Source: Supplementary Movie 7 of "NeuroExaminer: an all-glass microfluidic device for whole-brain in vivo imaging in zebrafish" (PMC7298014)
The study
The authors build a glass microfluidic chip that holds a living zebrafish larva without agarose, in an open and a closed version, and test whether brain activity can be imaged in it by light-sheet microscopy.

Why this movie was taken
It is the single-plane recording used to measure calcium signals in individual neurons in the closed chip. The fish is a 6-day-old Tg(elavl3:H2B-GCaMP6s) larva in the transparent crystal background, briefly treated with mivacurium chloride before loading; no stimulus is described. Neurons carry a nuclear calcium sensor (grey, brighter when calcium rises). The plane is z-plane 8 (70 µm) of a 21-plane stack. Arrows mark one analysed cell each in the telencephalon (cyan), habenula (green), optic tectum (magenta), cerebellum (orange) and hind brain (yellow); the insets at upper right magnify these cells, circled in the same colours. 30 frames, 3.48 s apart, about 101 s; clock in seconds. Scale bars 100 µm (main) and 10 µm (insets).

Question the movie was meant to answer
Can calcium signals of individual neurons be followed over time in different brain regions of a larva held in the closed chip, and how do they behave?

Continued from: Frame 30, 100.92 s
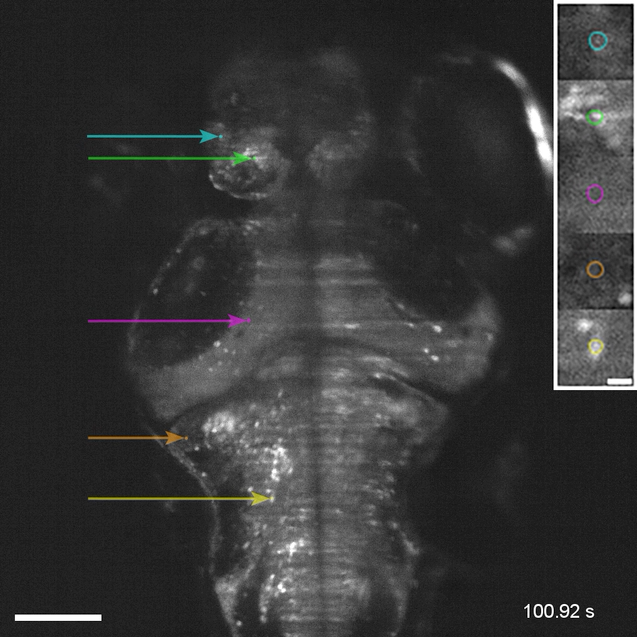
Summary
Firing lets calcium into these neurons, and H2B-GCaMP6s reports the part that reaches the nucleus, where signals linger for seconds. The hindbrain was probably recruited repeatedly. The recording opens in a burst, with nuclei on both sides of the caudal midline bright from 0 to about 14 s. They and a patch near the right cerebellum then brightened together at 34.80, 55.68 and 80.04 s. After each burst the midline signal lost roughly 60% per interval once the decline was under way, close to the sensor's reported decay of 3.5-4.1 s [PMC8154985]. At 97.44-100.92 s only left-sided cells were rising.

A second population did the opposite: a medial cluster in the left anterior hindbrain and lateral caudal patches on both sides brightened between bursts and dimmed during them. The marked hindbrain cell joined the bursts unequally, while the habenular cell varied on its own schedule and most of the tectum stayed even. Mivacurium acts at the muscle endplate, so central circuits could keep driving attempted swims, although none is recorded. Drift within the plane was slow, about 2 µm at most, with no jump of the whole brain at the bursts. The bursts also appear across many depths at once in Supplementary Movie 6, which contains this recording, so movement is not their main cause.

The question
Yes, for single nuclei at this sampling rate, with uneven strength between regions. The hindbrain cell gives the best evidence: a rise to 59.16 s and fall by 73.08 s, then a larger response at 80.04-87.00 s that reaches the top of the display range. The cerebellar cell has a clear transient at 59.16 s and a weaker one at 34.80 s. The telencephalic cell (55.68 s) and tectal cell (73.08 s) each show one transient whose fading over the next frames fits nuclear calcium. The habenular cell changes repeatedly (bright at 59.16 and 80.04 s, dimmer at 100.92 s), sometimes with and sometimes against the hindbrain. One example per cell says little about typical behaviour, and one plane at 3.48 s cannot resolve spikes or fine firing order.

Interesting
1. Hindbrain bursts begin 21-24 s apart after the longer opening one, perhaps from a locomotor rhythm. Recurrence and neural origin are fairly secure: in the ten-minute recording of this larva, bursts recur for about four minutes, rising together through much of the hindbrain's depth, then stop. Their link to swimming is a guess. Faster imaging with motor-nerve recording would test it, and why they stop is unknown.

2. Left anterior hindbrain activity passes from a bright row to a crosswise row and then a medial cluster as each of the three later bursts fades. The medial cluster and lateral caudal patches are active mainly between bursts. Ordered recruitment is the likelier reading, because the groups fade at calcium-like rates, and the alternation of the caudal patches with the midline persists when all depths are projected together. Other larvae have an anterior hindbrain population whose left and right halves alternate [PMC4841782]; here the caudal bursts are bilateral, so they are not simply that alternation. Recording both sides at equal clarity, with inhibition blocked, would show whether one population silences the other.

3. The marked hindbrain cell is recruited unequally: moderately in the opening burst, hardly at all in the second, strongly in the third and most in the fourth. This could mean changing input or excitability; leftover calcium is unlikely because the cell returned near background before the fourth burst. With one cell and four bursts, confidence in a growing trend is low. Longer recordings of many such cells, with the display not saturated, would show whether it persists.

